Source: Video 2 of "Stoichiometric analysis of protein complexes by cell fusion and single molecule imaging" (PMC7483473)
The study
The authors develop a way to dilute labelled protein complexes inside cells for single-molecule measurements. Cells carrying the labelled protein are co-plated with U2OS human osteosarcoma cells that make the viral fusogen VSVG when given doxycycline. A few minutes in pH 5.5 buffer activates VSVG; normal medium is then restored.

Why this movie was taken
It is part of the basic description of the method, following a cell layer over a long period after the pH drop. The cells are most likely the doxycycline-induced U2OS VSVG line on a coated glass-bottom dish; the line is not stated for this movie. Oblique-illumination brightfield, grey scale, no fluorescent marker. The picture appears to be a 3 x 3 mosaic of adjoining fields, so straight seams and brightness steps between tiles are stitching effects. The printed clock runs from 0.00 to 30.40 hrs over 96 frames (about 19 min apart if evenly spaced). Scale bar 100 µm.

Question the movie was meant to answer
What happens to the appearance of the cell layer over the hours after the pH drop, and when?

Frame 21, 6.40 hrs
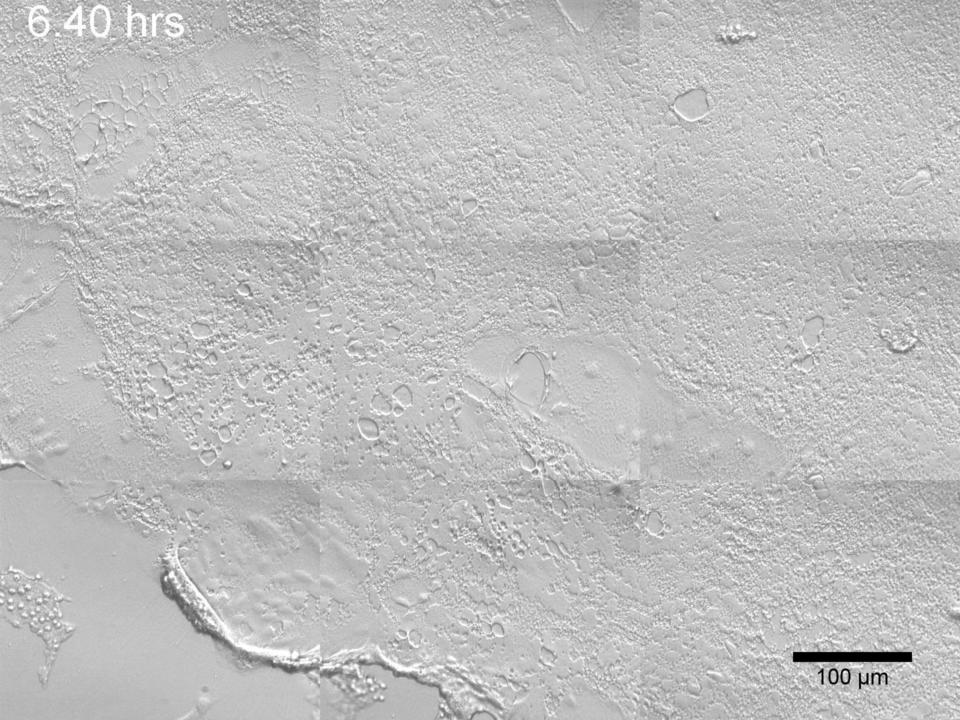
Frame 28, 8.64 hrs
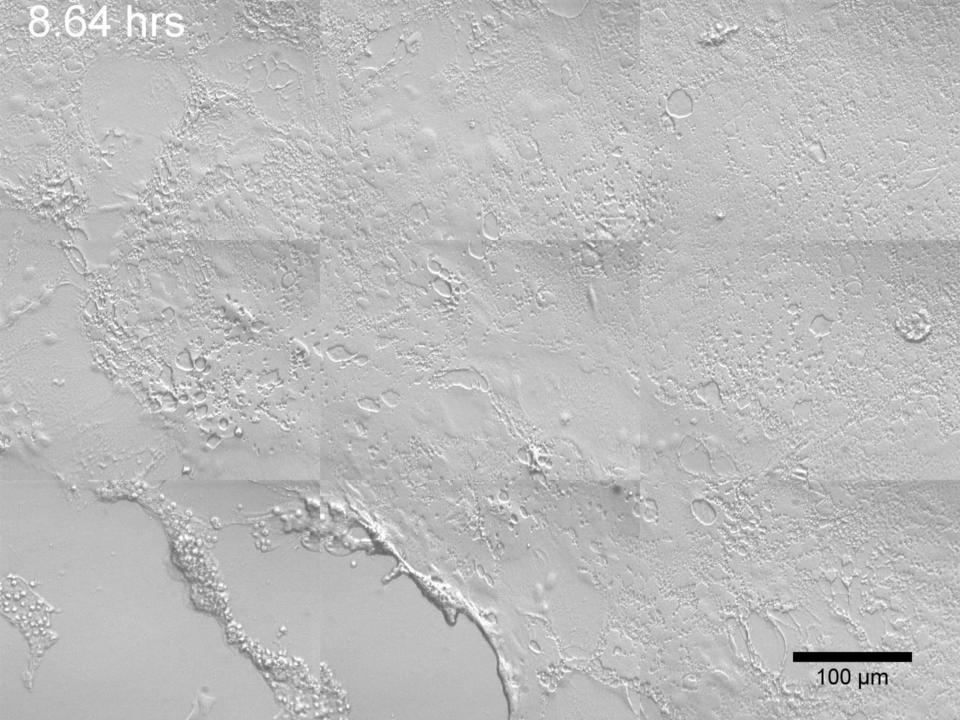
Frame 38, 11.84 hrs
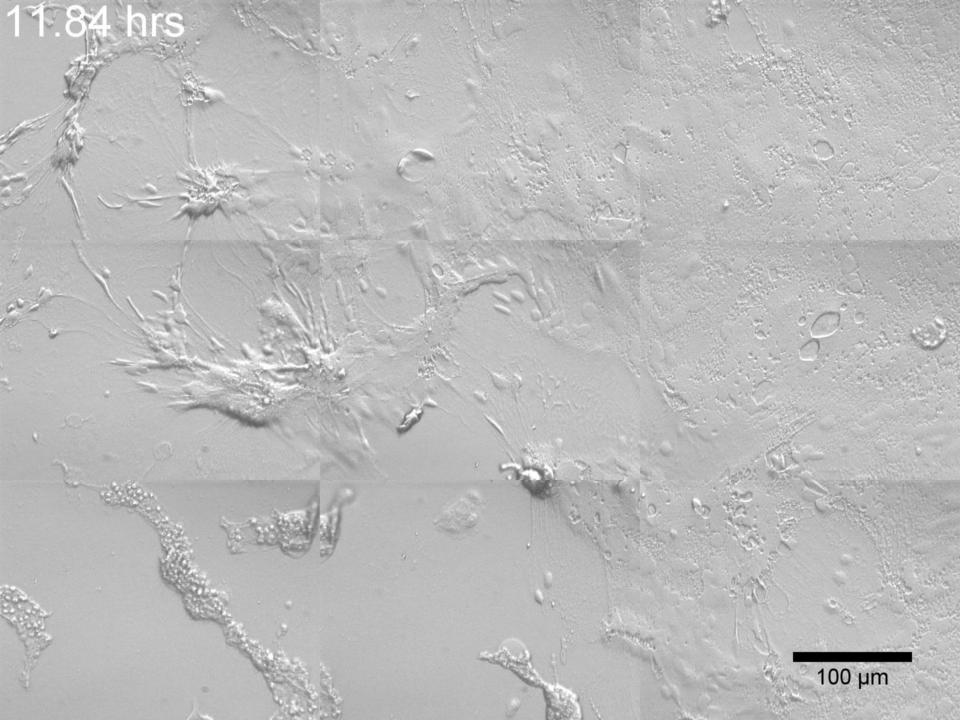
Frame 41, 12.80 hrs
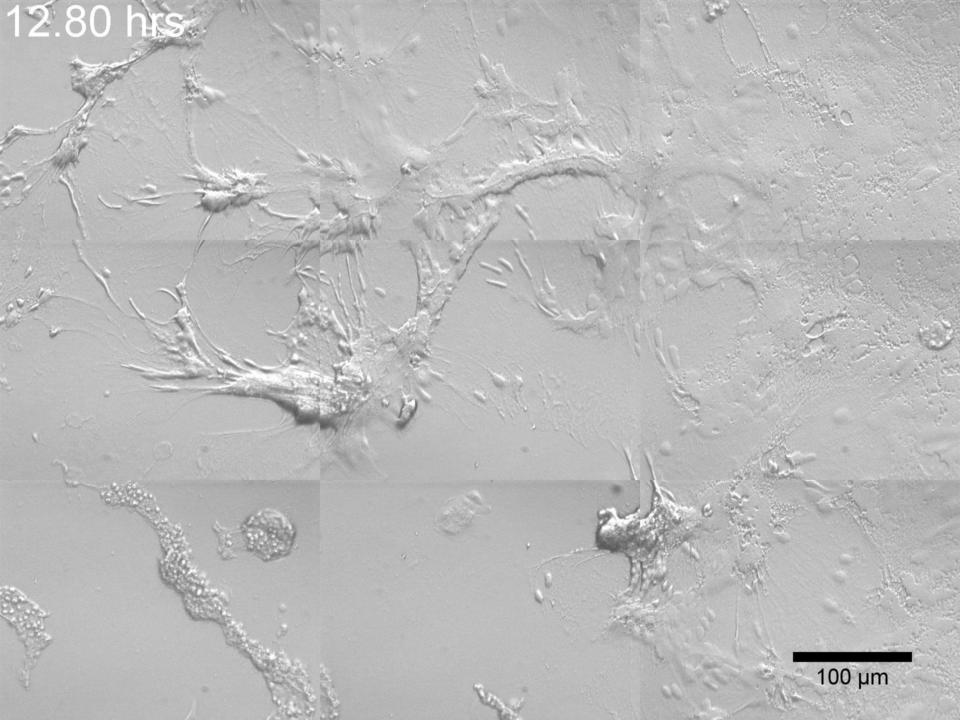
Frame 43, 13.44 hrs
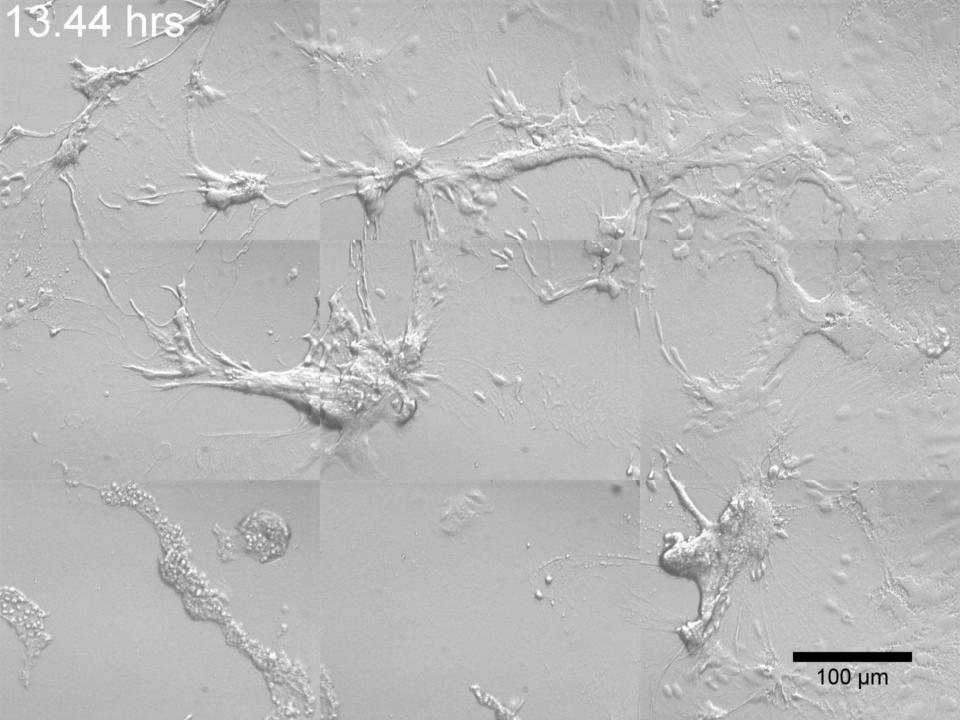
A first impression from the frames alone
The fused sheet tears itself apart in repeated cycles of stretch, rupture and recoil, beginning hours after it has flattened. Seen: the layer is unbroken at 3.84 hrs. A free edge has swept in by 4.16 hrs and the sheet tears again by 8.32 hrs. A cable straightens and has broken by 11.84 hrs, and the column snaps by 15.04 hrs and recoils into the knot. Edges arch between anchors, and nodes travel about 50-120 µm. Long quiet intervals separate the ruptures. Inference: tension is maintained or rebuilt after each tear. Joining many contractile cortices into one sheet may let it outpull its adhesions. The delay of about 2 hrs between flattening and first rupture is not explained by the method's description. Toxic loss of adhesion under ordinary tension is the main alternative.

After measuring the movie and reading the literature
Fused cell sheet tears apart under tension
In one filmed dish, the edge of a sheet made by fusing many cells peels back about four hours after fusion, and over the next eleven hours the sheet breaks at least four times, with the broken material springing back in three of those breaks.

What made this sheet tear cannot be decided here: there is no unfused acid-treated dish, no myosin inhibitor, no viability marker and no second dish. What can be decided is how it tore, in one field of one dish.

Cells made to fuse by a viral protein had merged into a broad sheet. No free edge is visible at 3.84 h; by 4.48 h bare glass and a thick rim fill the lower left corner. The edge came in from outside the picture, so the first tear was not filmed. Four later breaks could be pinned to one frame interval. By 8.00 h the sheet parts from its own rim, which stays stuck and turns granular. By 10.24 h a straight cable snaps and its free end jumps about 40 µm. By 11.84 h a taut strand breaks and one side balls up. By 15.04 h a column breaks; its lower part collapses, but the upper stump hardly moves. Recoil or collapse is thus seen in three of four breaks; these distances were read by eye.

This shows tension, and it is not drift: a stuck strip moves only 3 µm over 52 frames. The reader's cycles are not shown. No site was seen to stretch and break twice. Bare area is nearly steady only from about 5.1 to 7.4 h, then grows in 21 of 21 intervals, from 6% to 45% of the field. Its rate varies more than threefold, so pulses are not excluded. Along the one usable line of three, the edge speeds up from about 20 to 65 µm/h around the first filmed break. A weak test found no sheet-wide stretch before tearing.

Failing health under ordinary tension explains the delay at least as well as extra pulling caused by fusion. Vacuoles appear before and during retraction, partly exaggerated by a focus shift, and the authors report widespread death by 16-20 h. Against pure loss of adhesion, the first rim stayed attached.

The paper's text, Fig. S1 and legends report the delay and slow detachment, but the passages read do not describe tearing, recoil or tension. The nearest paper opened, PMC10008632, shows smooth muscle sheets that tear, retract and round up, with detachment reduced by blebbistatin. What is left as new is the same sequence in a fusogen-made syncytium, with no earlier report found in a limited search. I score it as a new example of contractile sheet dewetting.

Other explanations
1. Toxic or dying sheet losing adhesion under ordinary tension (about 0.45 as what sets the delay). For: vacuoles appear before and during retraction, the strip left at 8 h turns granular within a frame, authors report widespread death by 16-20 h. Against: in break 1 the rim stays stuck while the sheet parts from it, so not all failure is at the glass (1 event). Untested: no viability marker.
2. Fusion raises tension beyond adhesion (about 0.2). For: vigorous retraction on coated glass. Against: an immediate joining of cortices does not by itself predict hours of delay. Untested: no unfused control.
3. Membrane loss after fusion (about 0.1). A VSV-G study reports 15% less surface area within 30 min. Against: far earlier than tearing; the link is my inference.
4. Acid, washing or plating density without fusion (about 0.15). Untested.
5. Drift, stitching or focus making false tears (under 0.03). A stuck strip stays within 3 µm while edges move about 100 µm, and broken ends change shape.

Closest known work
Nearest, passages opened: PMC10008632. Contractile smooth muscle sheets on fibronectin-coated glass open a hole, cells across it speed up (about 150 µm/h) and tear off, aggregates tear off the substrate, round up and stabilise; modelled as brittle fracture plus active dewetting; blebbistatin strongly reduces detachment. Same: retraction, tearing strands, rounding, then stability. Different: unfused muscle cells, up to several layers, over days, with force tested. 
PMC8302681 (passages opened): VSV-G fusion with membrane loss, endocytosis and a transient energy drop, and actin changes in U2OS; no late tearing in the passages read. 
PMC10940750 (listing only): syncytia made by another fusogen die within days. 
Left as new: the same sequence in one fusogen-made syncytium, with times and distances. No paper on that was found; titles and abstracts only.

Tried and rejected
- Cyclic rebuilding of tension: no site repeats, bare area rises in 21 of 21 intervals. The immobile strip is only weak evidence, since it may be dead.
- Sheet-wide strain before the first tear: 1-2 px per frame, no common drift; weak test.
- Vacuolation as a precursor clock: mixed with a focus change.
- Knot and early rim tracks: seam lock and jumps, discarded.
- Edge position along x=300 and x=520: caught stuck fragments, discarded.
- Plain texture threshold as bare area: the flat early sheet scores as bare, so frames before 15 were not used.
- Other movies as controls: too short.

